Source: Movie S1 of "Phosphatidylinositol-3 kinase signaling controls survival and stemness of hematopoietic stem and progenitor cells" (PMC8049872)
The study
The authors use zebrafish embryos lacking functional Pten (ptena-/- ptenb-/-), a tumor suppressor that counteracts PI3K, and ask how this affects the formation of HSPCs. HSPCs arise from endothelial cells in the ventral wall of the dorsal aorta by endothelial to hematopoietic transition (EHT).

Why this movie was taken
It shows the aorta of a live, anaesthetised ptena-/- ptenb-/- mutant during the EHT period, 35 to 48 hours postfertilization. No drug is listed. The tg(kdrl:eGFP) transgene labels endothelial cells and the cells derived from them, shown here in grey. Single 3D view, anterior to the left; maximum projections of confocal stacks (2 µm steps, 40x objective, 2x zoom). The imaged region includes the dorsal aorta, intersegmental vessel and posterior cardinal vein. Coloured spots mark tracked HSPCs; the meaning of each spot colour is not given. Track lines are coloured by time, violet early to red late. The clock runs from 0 to about 12 h 25 min. Scale bar 30 µm.

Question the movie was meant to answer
How do individual cells in the aortic floor behave during EHT when Pten is absent, and what becomes of each tracked cell?

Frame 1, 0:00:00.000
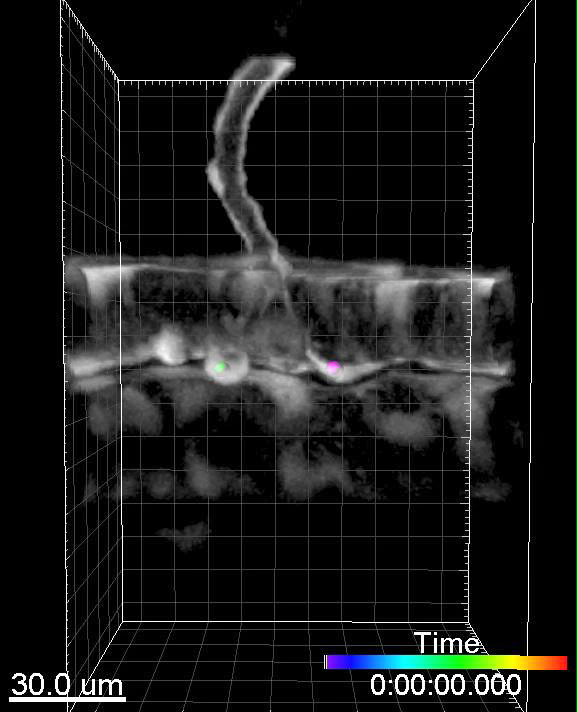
The floor of this Pten-deficient aorta has already begun EHT by about 35 hpf, and its two tracked cells appear to be at different stages. kdrl:eGFP outlines the endothelium of the aortic roof and floor, an intersegmental vessel rising from the roof, and fainter cells below, in the region of the posterior cardinal vein. The posterior tracked cell is still stretched along the floor but cupped toward the sub-aortic space, the bent shape that typically precedes emergence. The anterior one is already rounded, about 10 µm across, with a dim centre, and bulges below the floor line. Another bright, rounded cell, untracked, sits further anterior on the luminal side of the floor; its identity is uncertain.

In wild-type embryos, haemogenic endothelial cells bend, contract and loosen their junctions while neighbours close the gap. The freed HSPC enters the space between aorta and vein, and usually then the vein, to seed the caudal haematopoietic tissue. Pten dephosphorylates PIP3, so its loss should raise PI3K–Akt signalling, which could affect the cytoskeleton, adhesion and survival.

Starting EHT evidently does not require Pten. Whether these cells detach, survive and leave cannot be judged from one time point.

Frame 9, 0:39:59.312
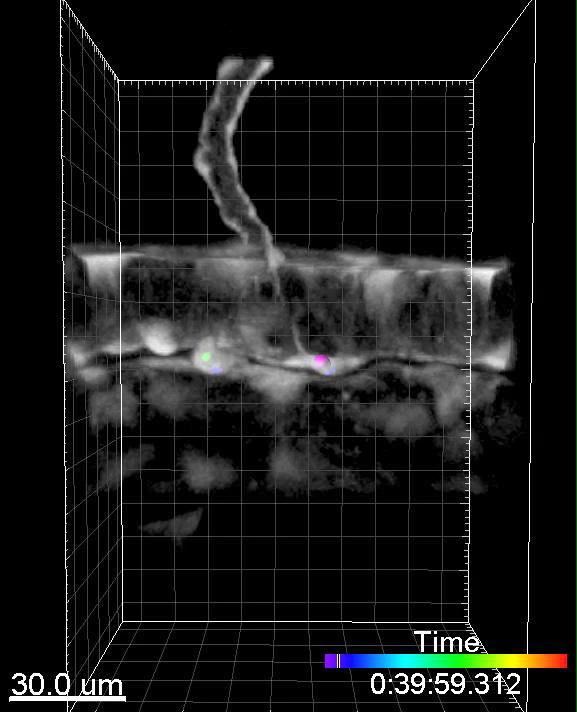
Neither tracked cell leaves the aortic floor in these 40 minutes, but both remodel in place. The anterior cell loses its smooth, ring-like outline from about 25 minutes on: its dim centre fills in, and its luminal side becomes lobed and uneven while its base stays at the floor. This suggests an active, unstable cortex, probably actomyosin-driven protrusion or blebbing. That would fit a cell working free of its neighbours, but also the start of a failing EHT or death; no separate fragments are clear yet, so the frames do not decide.

The posterior cell's deep cup becomes shallower as its body thickens into a spindle, still joined to the floor at both ends. Bending is evidently not a one-way step here, though rotation of the vessel could exaggerate the flattening. The untracked luminal cell becomes smoother and more oval, still against the floor.

The intersegmental vessel and aorta shift in much the same direction as the cells, so most of their track displacement is tissue drift, not migration.

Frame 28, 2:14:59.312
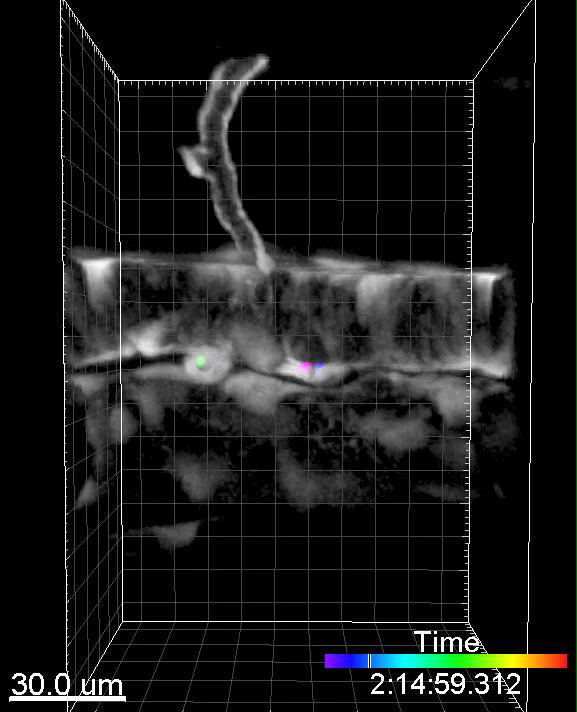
The anterior tracked cell regains a compact, rounded form without leaving the floor, so its earlier unevenness now looks like reversible cortical remodelling rather than the start of breakup. Its lobed luminal side smooths between about 1 h and 1 h 45 min, and a brighter rim around a dimmer centre returns. Cortical tension has probably recovered while some attachment to neighbours persists; rounding alone evidently does not release it.

The posterior cell stays anchored but becomes asymmetric: its anterior part thickens and tilts toward the lumen while its posterior part remains low and cupped. It may be contracting unevenly against junctions that still hold.

The untracked luminal cell stays rounded until about 1 h 45 min, then spreads into a tapered shape along the floor, suggesting renewed adhesion, although it could be deforming before detachment.

Away from the floor, the intersegmental vessel extends a short side projection after about 1 h 45 min, perhaps an endothelial sprout. So after more than two hours, neither tracked cell has completed EHT.

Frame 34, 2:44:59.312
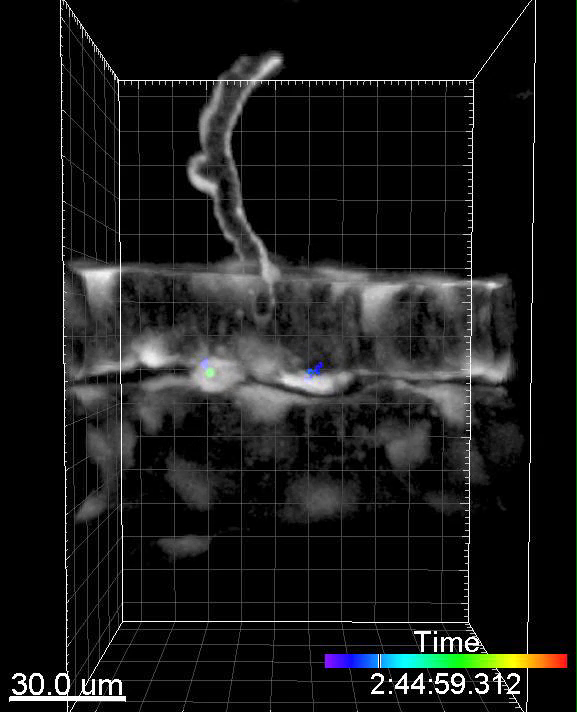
Both tracked cells are still held in the aortic floor, so EHT remains incomplete. The posterior cell evens out its earlier asymmetry: its thick, tilted anterior part settles and its body fills the cup, leaving a bright, boat-shaped cell with a convex underside toward the sub-aortic space. It is probably gathering its cell body between junctions that still hold at both ends. Its tracking spot is missing at 2:45, but the cell is intact, so the gap is not evidence of death or departure.

The anterior cell stays compact, but from about 2 h 30 min its round outline becomes slightly angular and its rim less distinct. This is probably another mild cortical fluctuation, with no fragments or separation to suggest death or release.

The untracked luminal cell becomes more compact again, weakening the idea that its spreading marked lasting re-adhesion. The intersegmental vessel's side projection swells into a curved, hollow-looking bulge, perhaps a curling sprout or one beginning to form a lumen.

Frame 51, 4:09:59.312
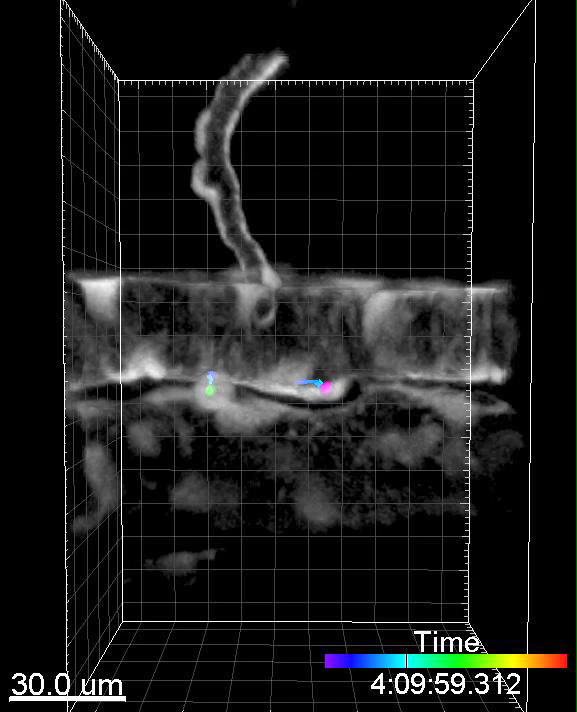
The anterior tracked cell is now probably leaving the aortic floor by the normal EHT route, into the sub-aortic space. It stays round and lodged in the floor until about 3 h 40 min. By 3 h 55 min the floor line looks more continuous above it, and by 4 h 10 min it has sunk a few micrometres further than the aorta's own downward drift. Neighbouring endothelial cells are presumably closing the gap while its last junctions give way. It is dimmer and overlaps a cell of the probable vein roof, so full release is unproven. That cell briefly arches away from the aorta at about 3 h 55 min, opening a pocket beside the emerging cell.

The posterior cell cups again: its bulk gathers posteriorly beneath an upturned end, leaving a tapered anterior tail. It shifts posteriorly by several micrometres, more than the intersegmental vessel base does, suggesting uneven contraction while still attached.

The untracked luminal cell extends briefly into the lumen at about 3 h 40 min, then spreads along the floor again, so its shape changes remain reversible.

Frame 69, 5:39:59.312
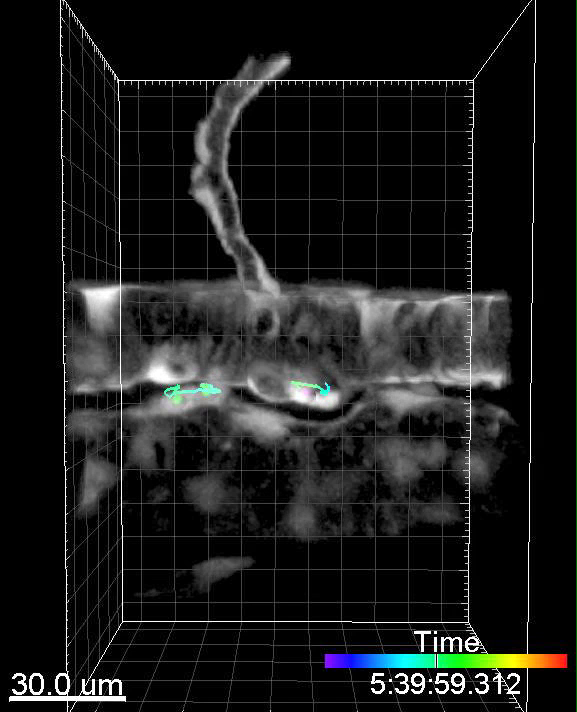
The anterior tracked cell has now very probably completed EHT and then divided in the sub-aortic space. Its single track becomes two adjacent spots at 4:25, which lie nearly 12 µm apart by 4:55, while its round outline gives way to an elongated body under a continuous floor. No cleavage furrow is resolved, so the division rests largely on the tracking, but in other zebrafish movies 31% of EHT sequences showed mitosis in this space (PMC6105311). The probable daughters behave differently. The anterior one travels about 12 µm from the exit site by 5:00, then comes back by about 3 µm, although the intersegmental vessel base barely shifts, so it is probably crawling between aorta and vein roof. The other stays within a few micrometres of the exit site. The tracks partly hide its spot from 5:20, so its loss is not shown.

The posterior cell stays in the floor. A thin process curls into the lumen from its anterior end from about 4:45, and by 5:40 it borders a dark, cup-like hollow joined to very bright lumps. This may be the rim of a renewed cup, in this cell or a neighbour, or blebbing, which is also seen in normal EHT (PMC6105311), so breakup is not shown. The pocket beneath it deepens without the cell entering it.

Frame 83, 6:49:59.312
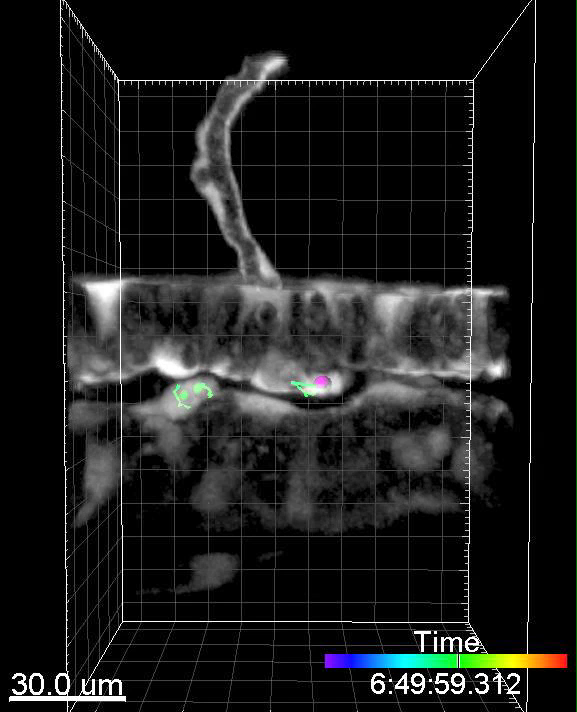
Both probable daughters of the anterior cell persist in the sub-aortic space and now gather together. They lie about 7 µm apart at 6:10, then draw to about 5 µm by 6:50, mainly because the posterior one moves some 2-3 µm anteriorly toward its nearly stationary sister. They now form a compact, wedge-shaped mass resting against the probable vein roof, beneath a continuous, arched aortic floor. They may be adhering to each other or to the vein before entering it, but no entry is visible.

The posterior cell becomes more continuous, which argues against irreversible breakup. The hollow at its anterior end fills in and its bright lumps blend by about 6:25, with no fragments dispersing. The hollow was perhaps a large bleb that the cortex retracted, or a cup in the floor that flattened. The cell remains lobed and held in the floor above its pocket, so its EHT is stalled and its survival unresolved.

The untracked luminal cell still alternates between bulging and spreading.

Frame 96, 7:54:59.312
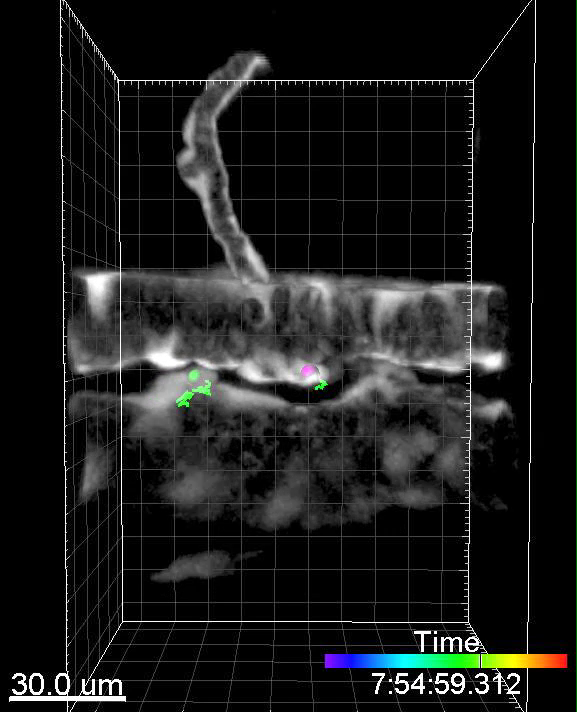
The two probable daughters of the anterior cell move apart again, so their compaction was not lasting adhesion. Their spots nearly overlap until about 7 h 10 min, then separate to about 7 µm by 7 h 45 min, one toward the vein roof and the other up against the aortic floor. Both are probably still motile between the vessels. At 7 h 55 min only the upper spot shows, but an earlier spot returned after such a gap. The missing daughter could be entering the vein, though the broadened mass blends with the vein roof and no entry is resolved.

The posterior cell loses bulk without detaching. Its luminal dome shrinks and dims, leaving a flatter, bright, scalloped strip by 7 h 55 min. It may be respreading, or shrinking before death; no fragments are seen. Its shift matches tissue drift.

Below the vein, an elongated kdrl:eGFP-positive cell rounds up and appears as two touching bodies at 7 h 45 min, probably a division, although an elongated profile returns ten minutes later.

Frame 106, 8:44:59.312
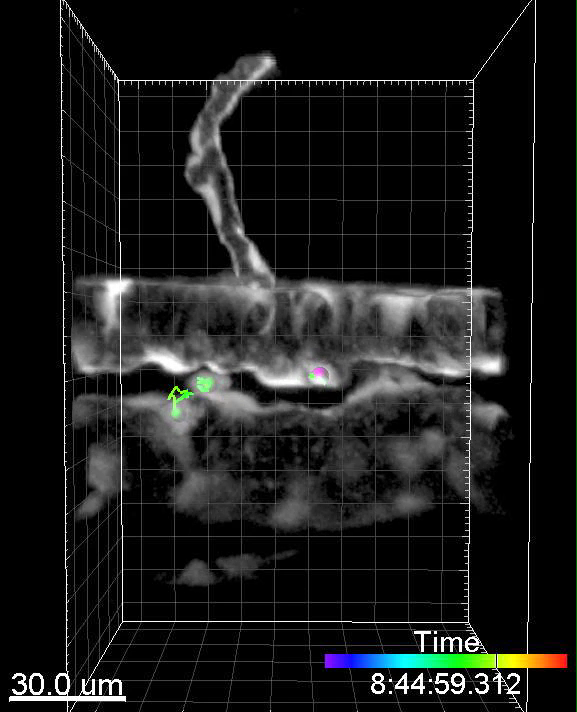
The two probable daughters of the anterior cell now take different paths, and one is probably entering the vein. Both are distinguishable again by 8:00, so the earlier gap was not departure. They lie about 7-10 µm apart until roughly 8:30. The more anterior daughter then drops about 4 µm in 15 minutes, and by 8:45 its spot sits just below the line of the vein roof, about 10 µm from its sister. Pushing between venous endothelial cells would fit this step, but the roof overlaps the cell in projection, so entry is not proven. Its sister stays as a rounded cell under the closed aortic floor.

The posterior cell still does not detach. Its anterior part thins into a bright, flat strip while a rounded, dimmer bulk remains at its posterior end. It is perhaps contracting toward that end; no fragments appear, and its shift is mostly drift.

Below the vein, the rounded cell becomes two bodies, clearly separated by 8:45, which strengthens the case for division.

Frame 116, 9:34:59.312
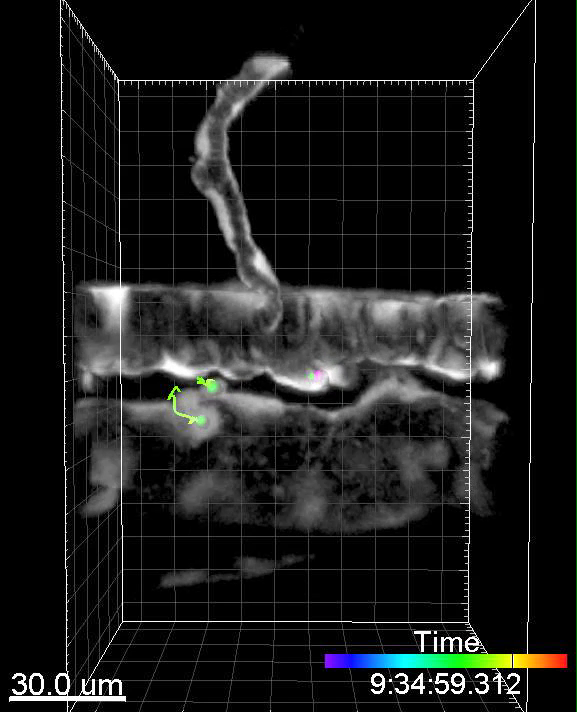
The anterior daughter has now very probably entered the vein and is holding onto the inside of its roof. By 8:55 its trailing, tapered shape has rounded into a distinct cell about 10 µm across, below a traceable roof line. It also moves posteriorly by about 5 µm more than the intersegmental vessel base, mostly in those first minutes, then slows. Free in venous flow, it would probably have been swept away; staying suggests adhesion to the wall, although projection still hides the crossing itself. Its sister remains in the sub-aortic space, moving little beyond tissue drift.

The posterior cell cups again, still attached to the floor. Its flat strip shortens and bows toward the vein while its posterior end turns up into bright, lobed bulges. It is probably contracting against junctions that hold; blebbing before death remains possible, but no fragments disperse.

The untracked luminal cell extends finger-like protrusions from about 9:10 and largely retracts them by 9:35. Below the vein, the two probable daughters elongate again, consistent with respreading after division.

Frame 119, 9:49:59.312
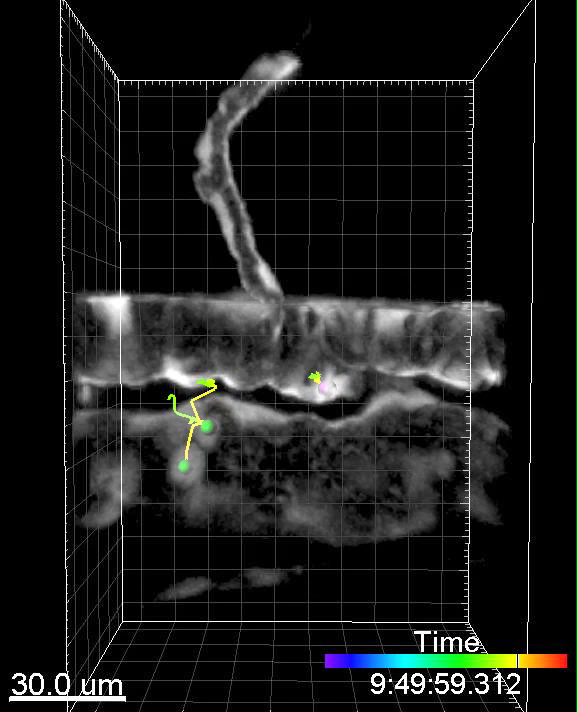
The second daughter now very probably follows its sister into the vein, apparently through the same stretch of roof. It leaves the aortic floor by 9:40, reaches the crossing site by 9:45 and lies just under the roof by 9:50, a descent of about 8 µm beyond the tissue's own downward drift. After hours in the sub-aortic space, this speed suggests that an opening, perhaps left by the first cell, limited entry more than motility did. The roof's edge curves down beside it, as though parted, though projection hides any pore.

The first daughter stretches deeper into the vein and then rounds up below its sister. It is probably yielding to flow while still tethered, since it is not swept away. Both probable products of this Pten-deficient EHT thus appear intact.

The posterior cell stays behind: its strip thins as its bulk gathers into a bright, knobbly cluster at its posterior end. Early apoptosis is possible, but knobbly outlines alone are weak evidence for it, since cells in normal EHT also bleb extensively (PMC6105311). The lobes remain together, and earlier ones were reversed.

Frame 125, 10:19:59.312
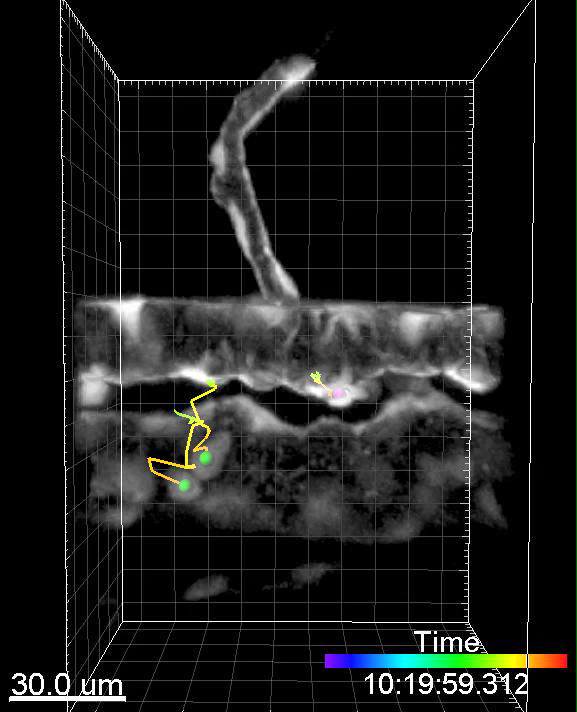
Both probable daughters remain inside the vein rather than being swept away, so wall adhesion still seems to hold them. The second moves from just under the roof to about 7-8 µm deeper, nearly all of it in uneven steps between 10:00 and 10:20, becoming an oblique oval. It is probably being drawn out by flow while its attachment yields in stages.

The first daughter's track holds until 10:05, jumps roughly 10 µm anteriorly by 10:10, then returns beneath its sister by 10:20, more than tissue drift explains. Venous blood normally runs anteriorly, so a tethered cell could swing downstream and recoil. The old site is empty at 10:15, which favours real movement, but another blurred cell lies at the jump site, so the track may have briefly switched cells.

The posterior cell, still fixed in the floor, condenses from separate knobs into a bright, cupped mass and moves only with drift. No fragments disperse, so its blebs may have been partly retracted again, leaving death unproven. The untracked luminal cell flattens along the floor.

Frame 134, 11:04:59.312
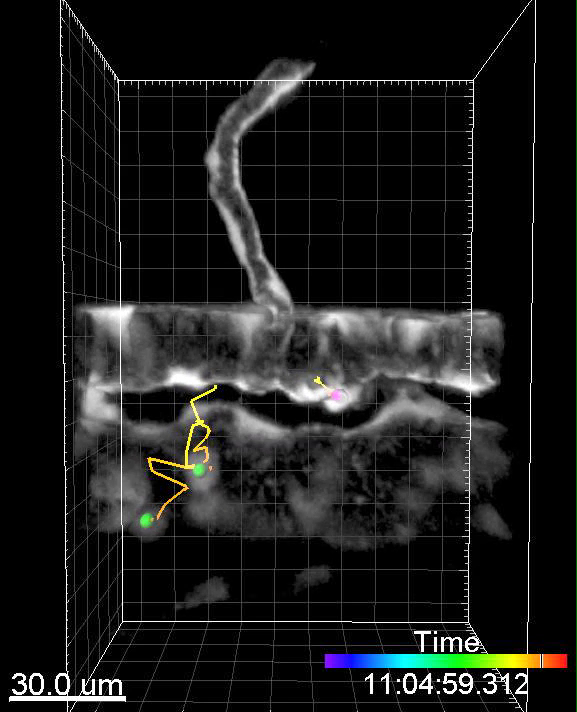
The two probable daughters now separate inside the vein, each apparently still held rather than carried off. The first stays beneath its sister until about 10:30, moves nearly 11 µm obliquely by 10:40, both anteriorly and ventrally, then holds near the vein's lower edge through 11:05. Its anterior component matches the usual direction of venous flow, so it probably lost one attachment, moved slightly downstream and caught again. It now lies against blurred cells, so its identity rests on the track. The second daughter rounds from its oblique oval by about 10:40 and then moves little beyond tissue drift. This weakens my suggestion that flow was drawing it off the wall: its attachment has held.

The posterior cell still remains in the floor. A lobed, ring-like bulge and a luminal process form at its posterior end, while its anterior strip brightens and thickens by 11:05. Continued remodelling suggests a live, contractile cortex, although prolonged blebbing still allows a failing EHT; no fragments disperse.

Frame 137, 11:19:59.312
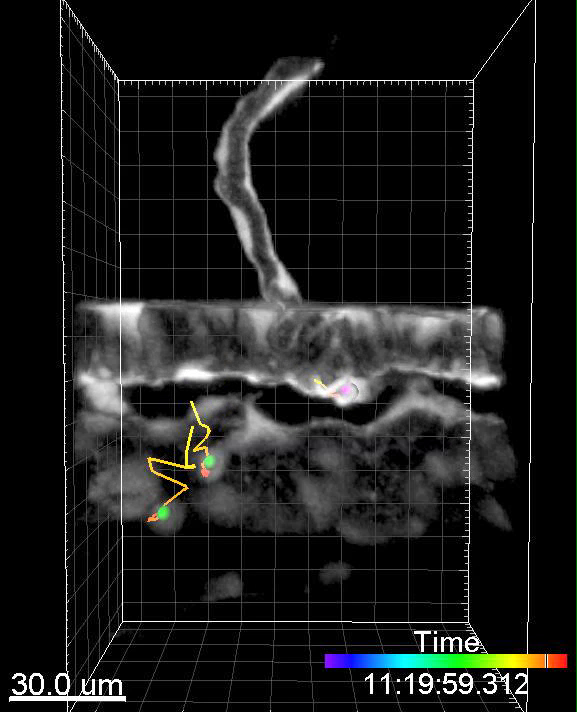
The roof of the vein is being remodelled where both daughters probably entered, while the cells themselves stay held below it. Its arched endothelial cell stays smooth to about 11:10; its thick posterior part then steepens, and by 11:20 it is a triangle pointing into the sub-aortic space with a thin process at its tip. A dark gap now separates it from the anterior part of the arch. These endothelial cells may be retracting from each other or shifting their junctions, but no cell is seen crossing, and projection could exaggerate the gap.

The second daughter moves little beyond tissue drift; the first shifts about 2 µm posteriorly beyond it, so both are probably still attached.

The posterior cell becomes more compact: its anterior strip thins while its posterior bulge rounds into a bright-rimmed body still joined to the floor. It may be gathering itself for a late release, although apoptotic rounding looks similar, and no fragments have broken away.

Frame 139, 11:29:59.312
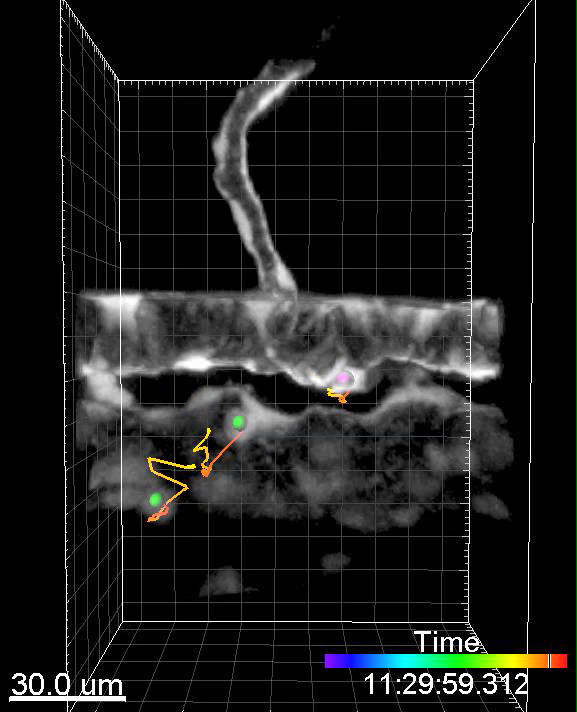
The second daughter makes a sudden move back toward the roof of the vein, after holding its place for most of the past 50 minutes. By 11:25 it has travelled about 10 µm posteriorly and dorsally beyond the tissue's dorsal drift; it then stays put, rounded against the underside of the thick roof cell. Its old site is left dark, which favours real movement over a track switch. Venous blood normally runs anteriorly, so passive washout is unlikely. It may have crawled along the wall or been pulled by a remaining adhesion, perhaps helped by an eddy.

The roof's ragged tip smooths, and by 11:30 the arch looks continuous again above the daughter. The gap I described was therefore probably transient reshaping or a projection effect, rather than lasting retraction. The first daughter moves little beyond drift.

The posterior cell loses its compact outline and sends a process into the aortic lumen while still anchored in the floor. This weakens the suggestion of imminent release; no fragments disperse.

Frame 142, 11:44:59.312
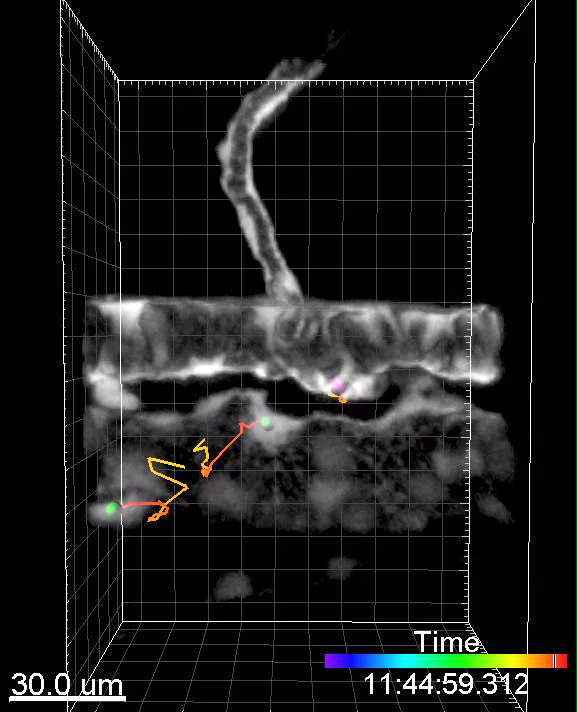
The first daughter is now being carried, or is crawling, anteriorly inside the vein. It holds its place until 11:35, then moves about 7 µm by 11:40 and another 5 µm by 11:45 along the vein's lower region, against the tissue's slight posterior drift. The direction fits venous flow, but roughly 1 µm per minute is far too slow for a free cell in blood, so it is probably rolling or releasing and re-catching on the wall. A blurred, elongated kdrl:eGFP-positive body lies at the new site, although nearby cells make identity depend on the track.

The second daughter goes the other way, about 5 µm posteriorly beyond drift and mainly by 11:40, until it overlaps the thick roof cell. It may be crawling beneath that cell or wedging into the roof; projection cannot separate these. The arch beside it becomes pointed again, so the roof is still reshaping.

The posterior cell lengthens posteriorly along the aortic floor and keeps its luminal process, still attached and without fragments.

